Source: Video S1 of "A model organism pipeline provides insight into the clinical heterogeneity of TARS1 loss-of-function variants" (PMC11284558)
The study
TARS1 encodes the enzyme that attaches threonine to its tRNA in the cytoplasm. The authors engineered missense variants at conserved residues and studied them in yeast, the worm C. elegans and mouse. In worms, the R432H change (R433H in human numbering) was introduced into the endogenous tars-1 gene by CRISPR-Cas9.

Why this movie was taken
It belongs to the thrash assay, which tests movement in liquid. Age-matched adults, 9 days after reaching adulthood (P9), were placed in M9 buffer in agarose-coated wells (1-5 worms per well), allowed to settle for 30-60 s, then filmed for 1 min with the WormLab system. Greyscale video, no fluorescent marker; worms appear dark on a bright field. Two clips play one after the other, about 10 s each: first wild type (N2 strain), then R432H/R432H tars-1 homozygotes. No clock, label or scale bar is visible in the first and last frames; the pixel size for this assay is not stated.

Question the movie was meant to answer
How do adult worms of each genotype move in liquid, and does their movement differ?

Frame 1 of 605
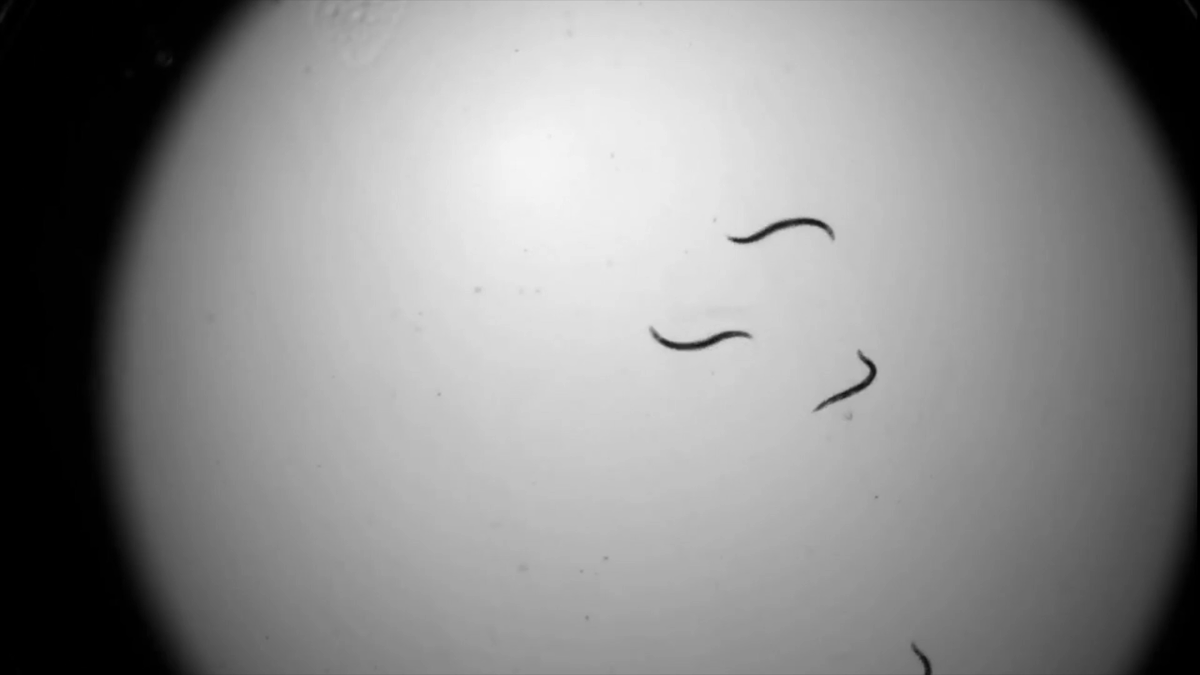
These are nine-day-old adult wild-type worms suspended in buffer, where *C. elegans* swims by thrashing: the body bends alternately toward its dorsal and ventral sides, usually once or twice a second in young, healthy adults. Each bend comes from body-wall muscle shortening on one side while the other relaxes. Cholinergic motor neurons excite the contracting side, and GABAergic neurons inhibit the opposite muscle. Stretch feedback helps pass the bend along the body, and the pressurised, elastic cuticle works against the muscle.

Threonyl-tRNA synthetase sits upstream of all this. It charges tRNA with threonine for cytoplasmic translation, so a weakened enzyme could limit the proteins that build and maintain muscle and neurons. Thrashing tests the combined output without showing which tissue fails, and these worms set the baseline for the R432H homozygotes. In one wild-type cohort swimming held up into middle age and slowed steeply only from about day 10-12 of adulthood (PMC2877737), so day nine lies just before that decline.

Three whole worms and part of a fourth are in view. Two hold shallow S-shapes, with opposite sides contracted at different points along the body, and one is sharply hooked near one end. Their muscles can evidently generate curvature, and the differing postures suggest that each worm is at its own phase of bending. One frame cannot show rate or vigour.

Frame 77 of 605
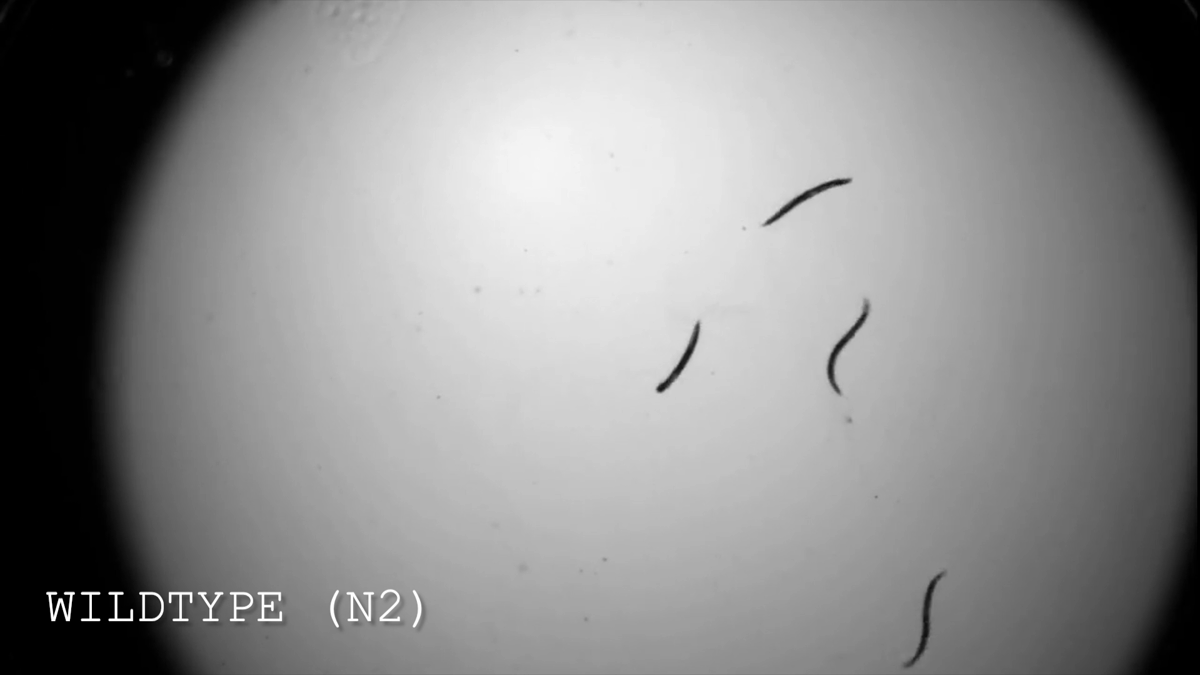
The wild-type worms are thrashing vigorously, so at nine days of adulthood their motor circuit can still switch contraction between the two sides quickly. The uppermost worm goes from a deep C-bend to the opposite one every 8-10 frames, about 0.3 s if the clip plays in real time, or roughly 1.6 full cycles per second. The worm to its lower right keeps a similar pace. Each bend appears first at the leading, paler end, presumably the head, and reaches the other end a few frames later. The worms move opposite to that wave, as forward swimming requires.

Much of the body often joins a single C, as expected in thin buffer, where swimming is known to use a wave longer than the body (PMC4277086). All four creep forward by about 0.2-0.4 body length. They bend out of step, supporting independent rhythms.

The middle worm thrashes alongside the others until about frame 55, then curls tightly at its head end for about 14 frames before releasing. It next looks short, probably because it is tilted out of plane.

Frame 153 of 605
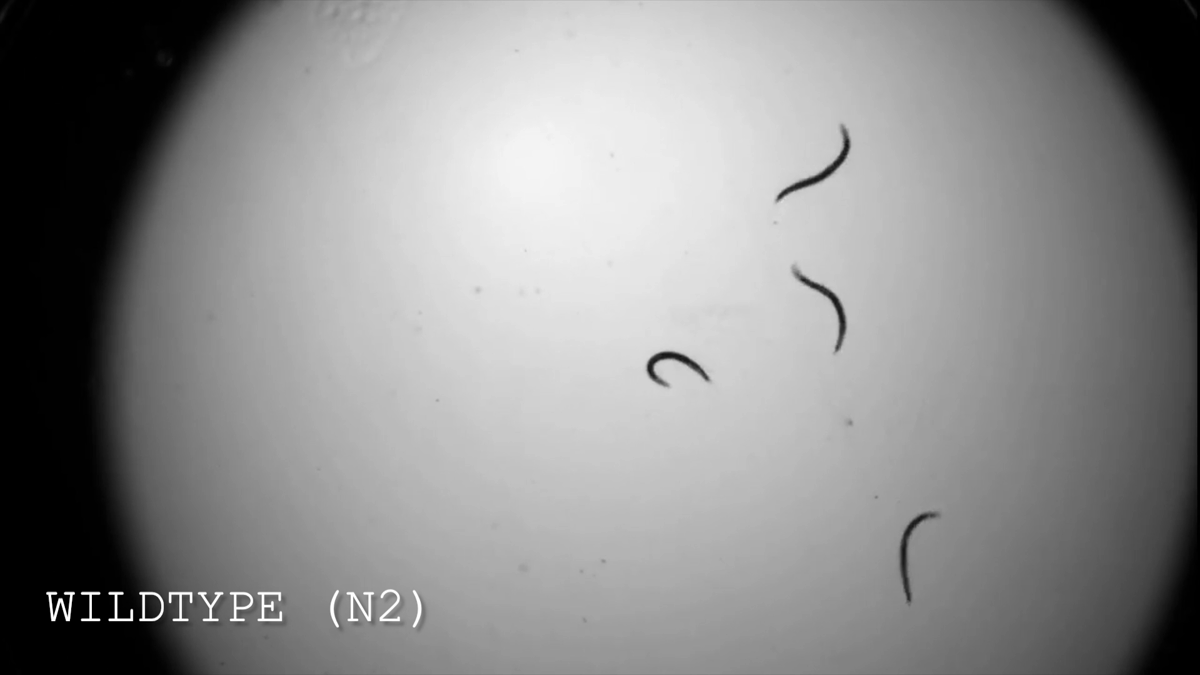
The wild-type worms keep up their rhythm, which supports an intact cycle of contraction on one side and relaxation on the other at this age. The uppermost worm tilts out of plane around frames 83-95, then completes about three full cycles, switching sides every 8-10 frames. The worm below it switches sides about nine times over the interval, close to 1.8 cycles per second. Each change of side requires active motor neurons and muscle that relaxes promptly; slow relaxation would hold the old bend.

The leftmost worm differs from its neighbours. It twice bends so tightly that its body nearly closes, first around frames 89-97 and then as a loop at about frames 117-131, roughly 0.5 s. Between and after these it bends the other way, forming an opposite-looking arch by about frame 141. The loop outlasts a normal half-stroke about twofold but still releases, so it is neither paralysis nor a fixed coil. A spontaneous turn probably explains it, though tilt may exaggerate the overlap.

The lowest worm advances by about 0.65 body length along its axis while bends run backward from its leading end, so it is generating its own thrust.

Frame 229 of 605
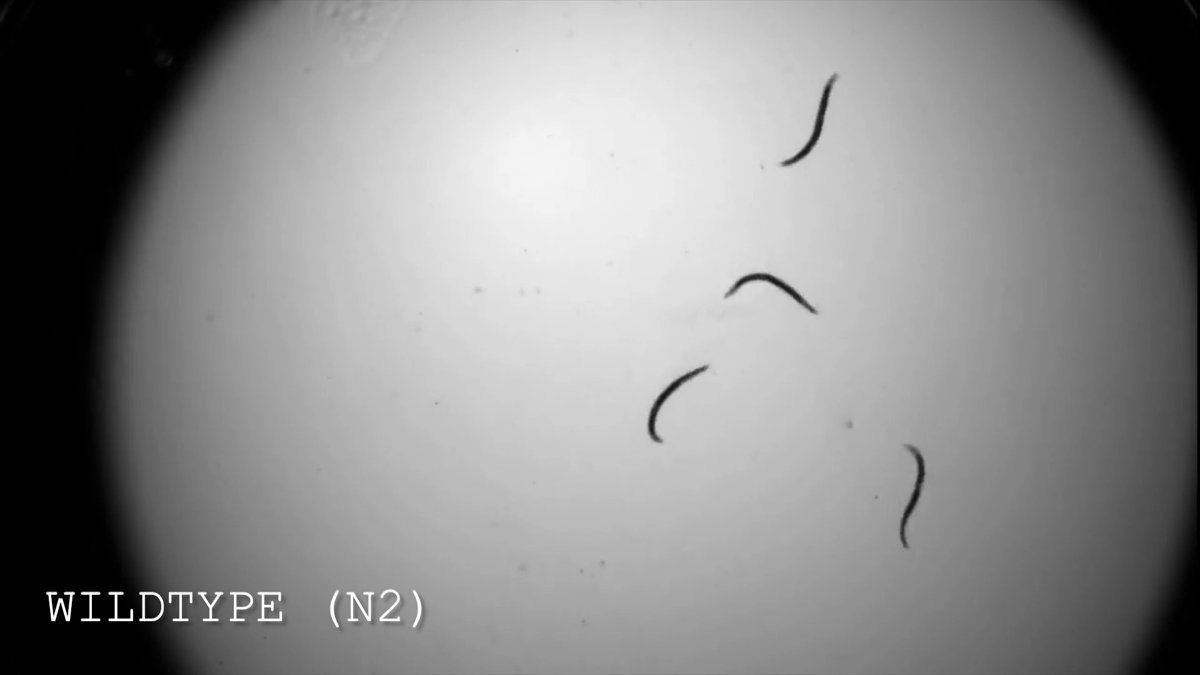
The wild-type worms keep thrashing without a clear pause, so neural drive and muscle relaxation hold up across successive strokes. The uppermost, second and lowest worms each change sides every 8-9 frames or so, about 1.7-1.9 cycles per second at real-time playback. Such regular strokes suggest that a steady rhythm is passed reliably to muscle on both sides.

The leftmost worm is less regular. Its ordinary strokes take about 10 frames, but near frames 177 and 201 it bends roughly twice as deeply, in opposite directions, and takes longer over each stroke. Strong shortening on both sides favours large-amplitude strokes, although repeated turning could also stretch them out.

The second worm swings its heading round while moving by just over half a body length toward its leading end. It is therefore steering as it swims, probably through slightly unequal strokes. The lowest worm advances a similar distance and the uppermost about 0.4. In each, the body moves opposite to its travelling bends, favouring self-generated thrust over fluid drift.

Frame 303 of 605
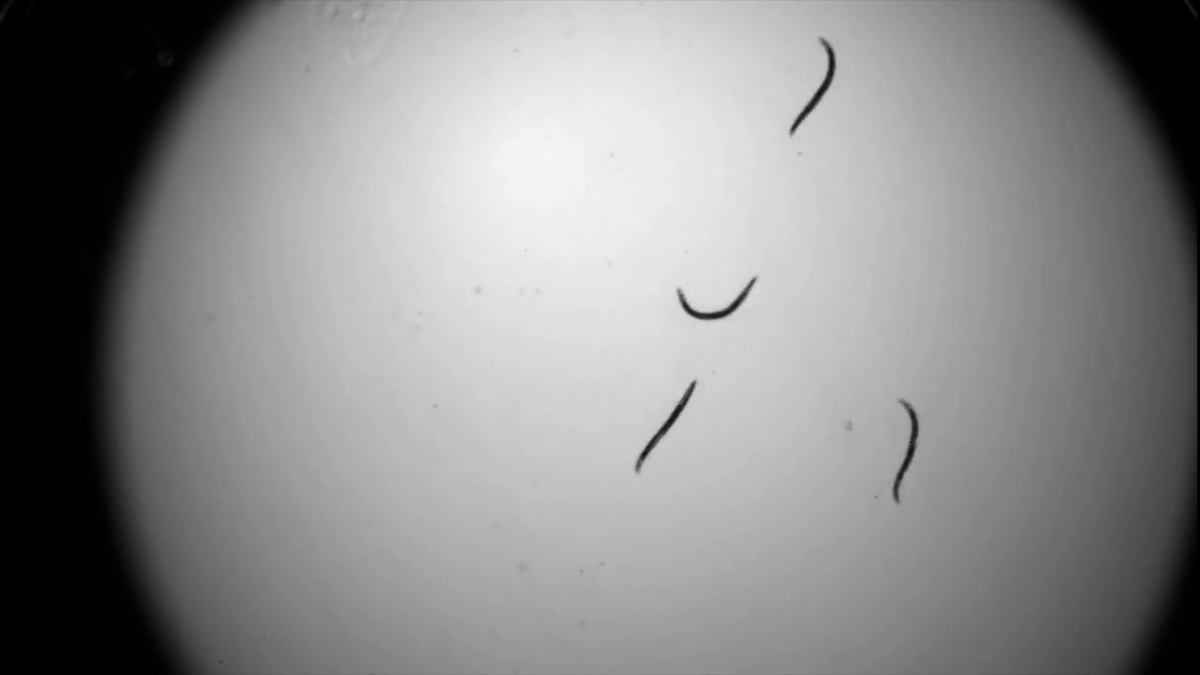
The wild-type worms are still swinging fully between sides as their clip nears its end, so the roughly ten seconds shown give no sign of failing coordination. The second worm changes sides every 8 frames, about 1.9 cycles per second, while the leftmost takes about 10 and again makes deep bends near frames 277 and 289. The lowest worm's half-strokes lengthen from about 8 frames earlier to about 10 as its bends deepen. This modest slowing could be early fatigue, but is as likely a change of stroke. The uppermost tilts out of plane for a while, then resumes. Such reversals need each muscle side to release promptly, which the alternating excitation and inhibition described earlier would supply.

The second worm passes from arch through S to U and back. Its S-shapes show opposite sides contracting at different body levels as the bend passes from the leading end toward the rear. The worm shifts half a body length the other way, as swimming thrust predicts.

Over the whole clip the four wild-type worms cover roughly 0.8-1.9 body lengths. Fast, reversible bending that carries the worm forward is the baseline for the R432H comparison.

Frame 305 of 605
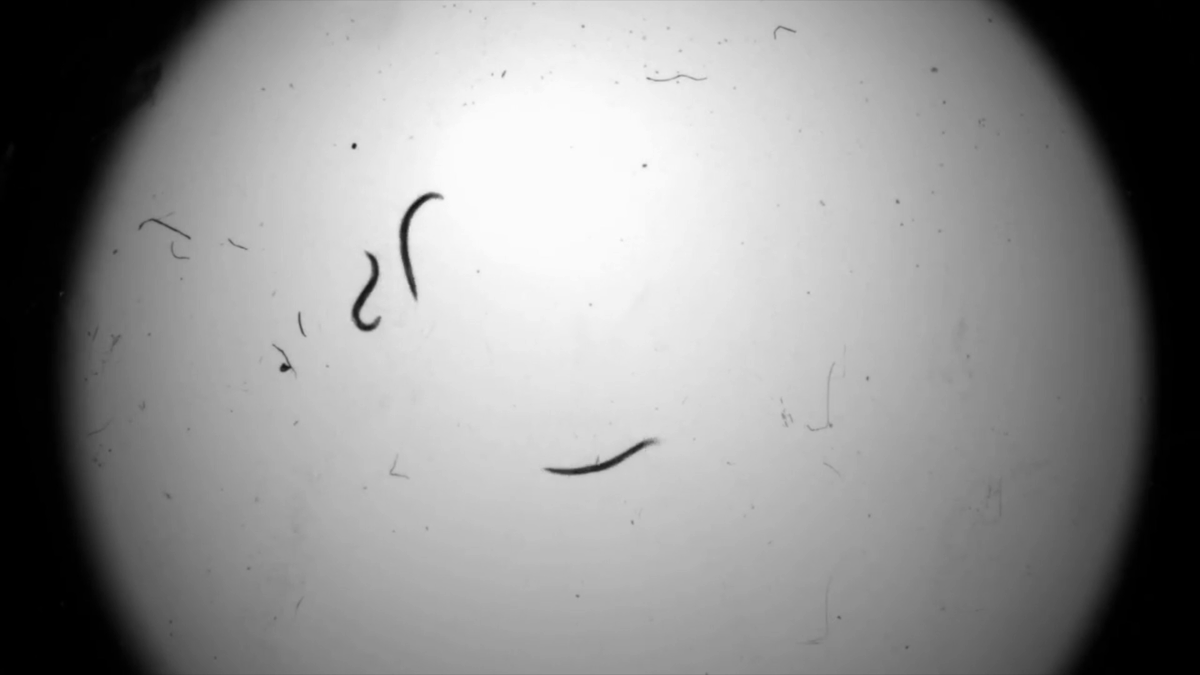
The worms are now R432H/R432H homozygotes; the movie has cut to its second clip, so the new postures are not a response by the wild-type animals. These adults reached day nine, so the variant enzyme, perhaps helped early on by maternal supply, must have charged enough threonyl-tRNA for development. Complete loss of such an essential synthetase would be expected to arrest growth.

Three mutants are in view. One hooks sharply near one end, a second holds a tight S with opposite sides contracted at different levels, and the third is only gently curved. Their muscles can therefore still shorten locally on either side, which argues against complete paralysis or a general loss of contractility. They look about as long as the wild type, though magnification may differ between clips.

If threonine charging is limiting, slowed translation could deplete synaptic or contractile proteins, probably slowing the rhythm or weakening each stroke. A single posture cannot distinguish a passing bend from a held one.

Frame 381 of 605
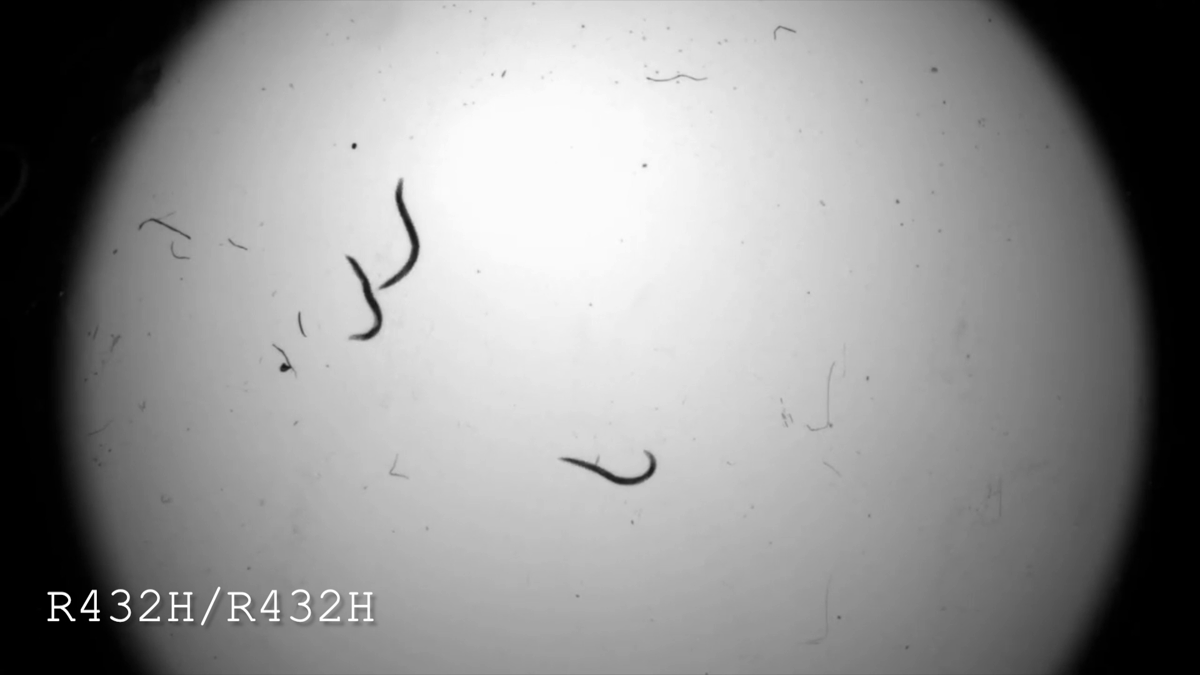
The R432H homozygotes are all still bending, but slowly and less uniformly than the wild type. The left-hand worm takes about 60 frames (2 s at real-time playback) to unbend its hooked lower end and curl it the other way. Its bend moves from that end toward mid-body, so propagation between segments persists. That end is paler, like the leading end of the wild-type swimmers, so it is probably the head.

Its neighbour starts a new bend at its paler upper end, probably the head, but this bend stops short and fades by about frame 347. The opposite side is then recruited from the other end, and the worm reverses its C by about frame 380. The wave has therefore changed direction from head-led to probably tail-led, a switch that command neurons for forward and backward movement normally control.

The lowest worm repeats its arch after 40 frames, about 0.75 cycles per second and less than half the wild-type pace, with deeper bends to one side. None travels more than about 0.1 body length.

Muscle on both sides can contract and release, ruling out paralysis. Limited threonine charging could have weakened rhythm generation, synaptic drive or muscle; individual ageing could explain the spread, and three worms cannot separate these.

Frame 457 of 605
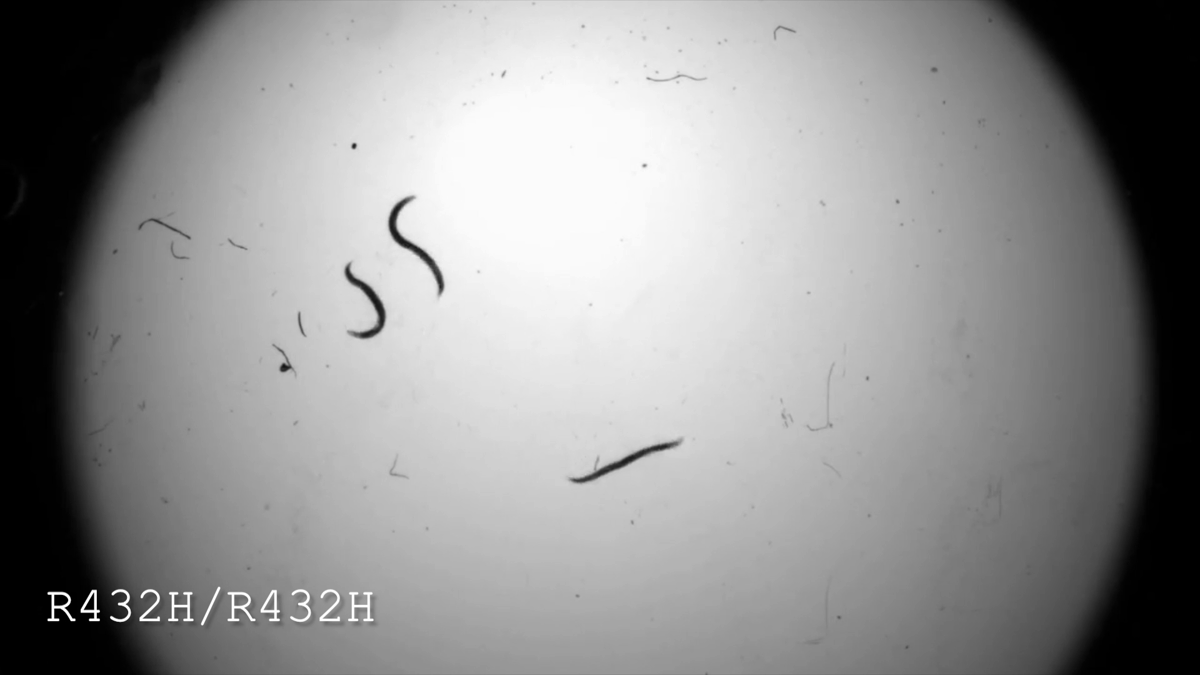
The R432H homozygotes still generate swimming waves, but these come slowly, and in one worm they fail to carry through the body. The uppermost holds a C on one side through about frame 406, forms an S, then holds the opposite C around frames 432-444 before another S begins the return. Each half-cycle takes about 45 frames, so its rhythm is near one-third of a cycle per second, about a fifth of the wild-type pace. Every new bend starts at its lower end, probably the tail, and moves up. Segments remain coupled while the worm swims in reverse. In wild type such tail-led waves are known but rare (PMC4102393).

The lowest worm repeats its hook after about 50 frames, now near 0.6 cycles per second. It bends deeply to one side and hardly passes straight to the other, so its strokes are strongly one-sided.

The left-hand worm keeps its mid-body bent the same way throughout. That bend entered from the lower, probable head end, then stalled; a following bend appeared at the head around frames 405-425 but withdrew. Weak drive to the opposite muscle, slow relaxation or a pause before a change of direction could cause this. Deep bends elsewhere suggest that rhythm or switching is more affected than maximal shortening.

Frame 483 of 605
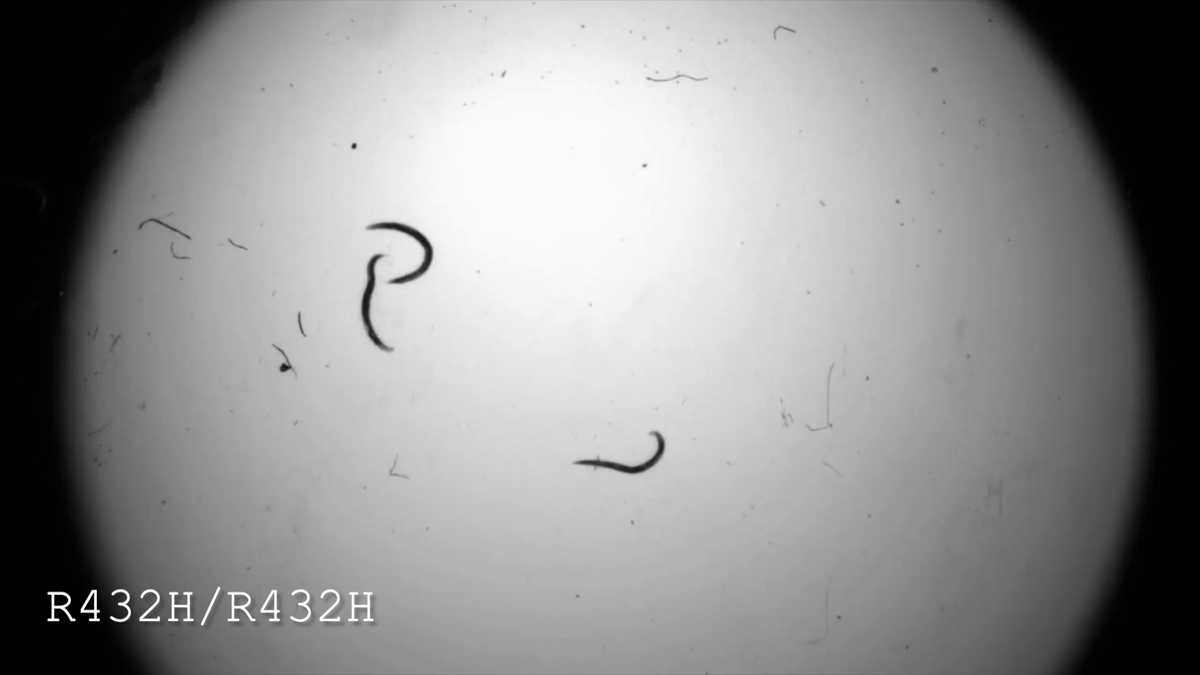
The R432H homozygotes are changing sides slowly, and one does so by backing a bend out the way it came. In the left-hand worm the long-held mid-body bend slides back toward its lower, probable head end and leaves there by about frame 474. By frame 483 the mid-body curves the opposite way. The opposing muscle can therefore be recruited and the old side can relax, which argues against a fixed block. But the bend never travelled the length of the body: it entered and left through the same end, so its wave changed direction partway, perhaps as a brief switch to backward drive. The hook at its upper end persists.

The uppermost worm's new bend spreads from its lower, probable tail end until most of the body forms a C, about 40 frames after the opposite C; wild-type reversals take 8-10. In the lowest worm, a new bend starts at the hooked, probable head end while the arch clears the other, reversing in about 15-20 frames.

Slow reversal despite deep bending probably points to neural drive or relaxation, though muscle weakness remains possible. None moves more than about 0.05 body length.

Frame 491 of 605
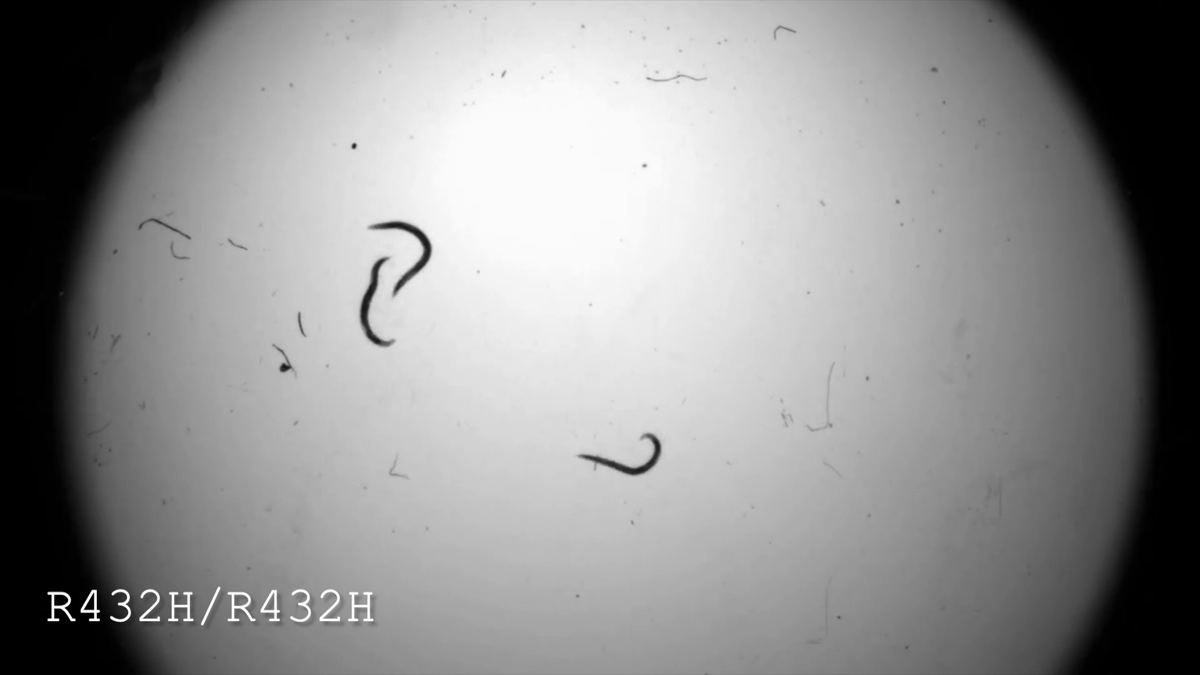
The R432H homozygotes are part-way through slow strokes. In 8 frames (about 0.27 s at real-time playback) a wild-type worm would complete most or all of a reversal, whereas each mutant changes shape only modestly, with no fast stroke between the closely spaced frames. Bending also slows naturally near a turning point, so this short interval alone cannot give a rate.

The uppermost worm begins to leave its C: its lower, probable tail end steadily straightens and swings away while the rest stays bent. Release therefore starts at the end where its earlier bends began, so its muscles can relax in sequence as the reversed wave continues. The left-hand worm curls its lower end further toward the side its mid-body already bends to, and its upper hook remains. The lowest worm tightens its hooked end slightly.

Smooth, local progress without visible jerks fits delayed rhythm or slow muscle kinetics, probably downstream of impaired translation, rather than uncoordinated contraction.

